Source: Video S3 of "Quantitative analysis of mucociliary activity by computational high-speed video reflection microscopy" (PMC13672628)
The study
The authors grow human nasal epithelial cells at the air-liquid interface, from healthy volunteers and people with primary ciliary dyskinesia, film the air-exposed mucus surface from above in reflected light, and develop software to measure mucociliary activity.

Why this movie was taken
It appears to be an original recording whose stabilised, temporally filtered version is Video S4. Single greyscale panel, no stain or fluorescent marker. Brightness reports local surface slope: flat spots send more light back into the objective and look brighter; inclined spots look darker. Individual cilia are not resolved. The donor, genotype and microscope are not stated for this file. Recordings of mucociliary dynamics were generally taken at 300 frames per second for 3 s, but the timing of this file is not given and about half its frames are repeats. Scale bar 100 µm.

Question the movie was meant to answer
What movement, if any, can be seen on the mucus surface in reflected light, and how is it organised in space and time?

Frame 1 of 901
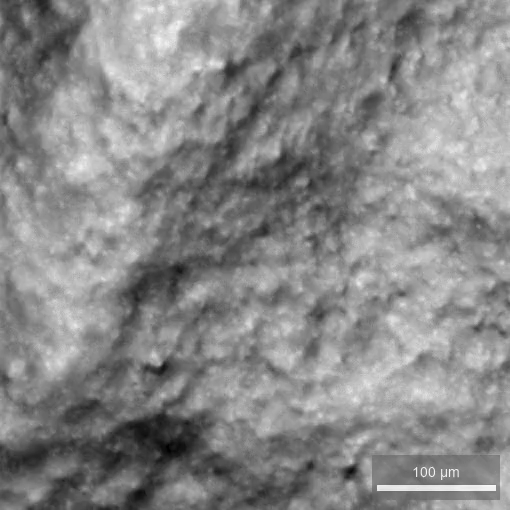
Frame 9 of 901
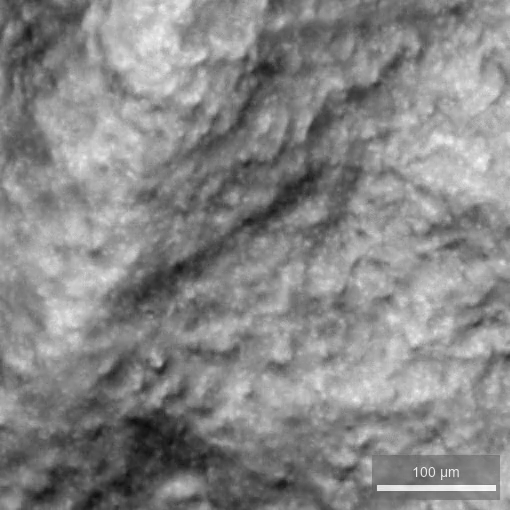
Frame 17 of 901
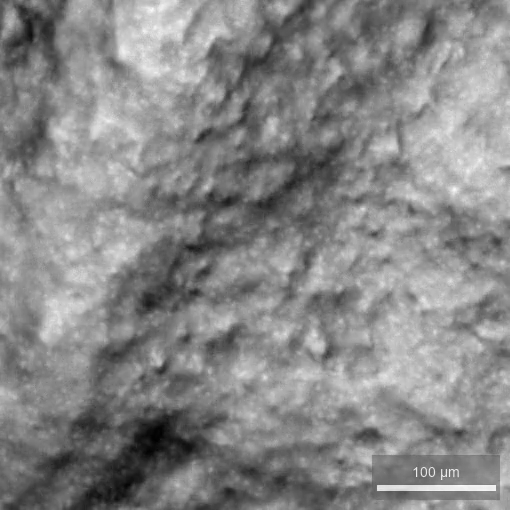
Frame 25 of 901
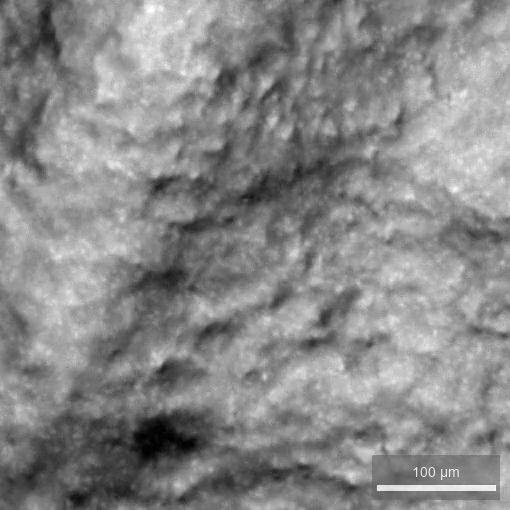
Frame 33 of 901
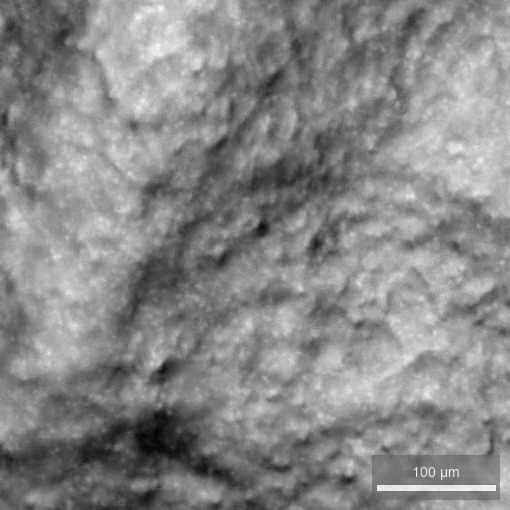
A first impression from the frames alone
The notch may be a moving boundary in the gel, not just a passive speck. Seen: in the kymograph the notch advances almost linearly. Later in the movie (from about frame 600) a bright, weakly striped band lies just ahead of it, while the strip behind looks darker and more strongly streaked by the beat. In the close-ups the notch starts as a small pit and from about frame 695 is often a larger bright-lipped fold with a dark trailing crease. Inference: it could be the edge of a mucus raft or a fold where moving gel meets slower gel, so that thickness or coupling to the cilia differs on its two sides. The notes use it only as a transport landmark. The late enlargement could still be beat phase or the notch entering flatter ground.

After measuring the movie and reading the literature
Drifting mucus notch is carried, not a boundary
One small pit-like mark on airway mucus drifts steadily and its dark part roughly doubles in area late in the movie, but most of the field drifts at about the same speed, the beating is not measurably different before and after it passes, and two similar marks in another movie of the paper also ride within thick mucus and darken as they go.

Three limits come first. No thickness was measured, so what the notch is cannot be tested. A speed jump across it could not be cleanly tested. All claims about this notch rest on one object in one movie.

The notch is real and travels in a straight line, about 30 µm in all, while large dark bands and bright specks stay fixed. Most of the field drifts with it: in 63 of 80 windows elsewhere the best speed along its direction matches its own. The simplest reading is a mucus film sliding over static relief and carrying the notch.

The reader was right about late growth. Averaged over whole beats, the dark body keeps a length of 14-20 pixels to about frame 600, then reaches 31 pixels with about twice the area; the ground it entered was bright beforehand. Single frames barely show this because beating swings the area widely.

The boundary idea is not supported. The ahead-behind brightness contrast exists from the start and its raw late size is ordinary (p=0.32), though a small site-corrected contrast remains (p 0.007-0.037). Late beating is nominally stronger ahead, though in mid-movie it was stronger behind. The same sites beat alike before and after passage (p=0.89). Injection shows a two-fold step would have been seen, a 1.3-fold step would not.

One measurement leans the reader's way: texture just ahead seems slower than behind. Differences as large occur in 30% of 40 control pairs, but so slow a peak occurs in only 8 of 120 control windows. The slow signal comes from early frames ahead and is mirrored by late frames behind, as a leftover of background subtraction along the notch's own path would give. That explanation is inferred.

MOESM8 gives the best comparison. Its labelled droplet edge is a long line where beat amplitude about doubles. Within its thick layer 2 of 2 tracked notches drift steadily and both darken over more area. MOESM7 shows labelled spores carried in a channel, and MOESM2/3 show no such notch.

The notch is therefore most likely a dimple, bump or particle meniscus carried by the film. Why it lengthened is untested; a small deforming fold is possible. No source figure could be opened, and the passages I read do not mention the notch. Tracking natural inclusions in mucus is established. What is left as new is one measured lengthening, of low interest.

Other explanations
1. Moving boundary or raft edge with different thickness or ciliary coupling on its two sides. For: late lengthening, small site-corrected brightness contrast, nominally slower texture ahead. Against: no amplitude step, 2-fold step excluded but not 1.3-fold; compact object; labelled edge in MOESM8 looks different. About 8%.
2. Small fold deforming inside one moving gel. For: lengthening 17 to 26 µm; 2 of 2 MOESM8 notches also grow. Against: changing relief or tilt would do the same. About 17%.
3. Particle (spore, debris, shed cell) with meniscus: included in the best explanation. Spores are used in transport recordings and labelled in MOESM7, but look like plain dark spots and are not stated for this file.
4. Beat phase alone: rejected for the lengthening.
5. Static dark ground alone: rejected for the dark body; it can account for the raw bright/dark contrast.
6. Stage drift: rejected, bands and specks stay fixed.

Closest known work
Nearest: PMC13672628 (source, opened): same method, moving mucus, thickness boundaries; its MOESM8 shows 2 similar drifting notches, unremarked in the passages I read. Left as new: only the measured late lengthening of 1 notch (17 to 26 µm) with unknown cause.
PMC13635642 (opened, keyword passages): label-free tracking of mucin aggregates and debris carried in mucus of human airway cultures. Same: natural inclusions as transport markers. Differs: third-harmonic imaging, no surface notch or shape change in the passages read.
PMC3553101 (opened, keyword passages): micro-OCT measures transport from visible inclusions in mucus. Differs: cross-section, no notch shape.
PMC9060506 (search abstract only): particles recoil on elastic strands in cystic fibrosis pigs; here motion is steady.

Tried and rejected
Site-mean-corrected amplitude test: blind to an injected 1.3-fold step (0.029 to 0.025), null result not counted. Its brightness counterpart had no injection test, so its small p values are reported but not explained.
Same-site brightness after minus before: -52 grey levels, null 0.6±4.9, p=0.003. Windows begin only 11 px from the track, so the notch's dark body and tail enter; it is not evidence of a boundary, nor does it exclude one.
Background subtraction with a 16 px mask and late-minus-early differences exaggerated growth; discarded.
Velocity jump: first tile test uninformative, but the tile straight ahead had best speed near zero (-0.01, 0.00; correlation 0.26) and one 40 px behind (-0.06, +0.02; 0.21), which favours the reader. Repeat with injection control: injected slow texture ahead was recovered (0.02), but real data near the path look contaminated by the mean-subtraction ghost; at 50-75 px ahead speeds are 0.08-0.10 with correlation only 0.03-0.13. Left undecided.

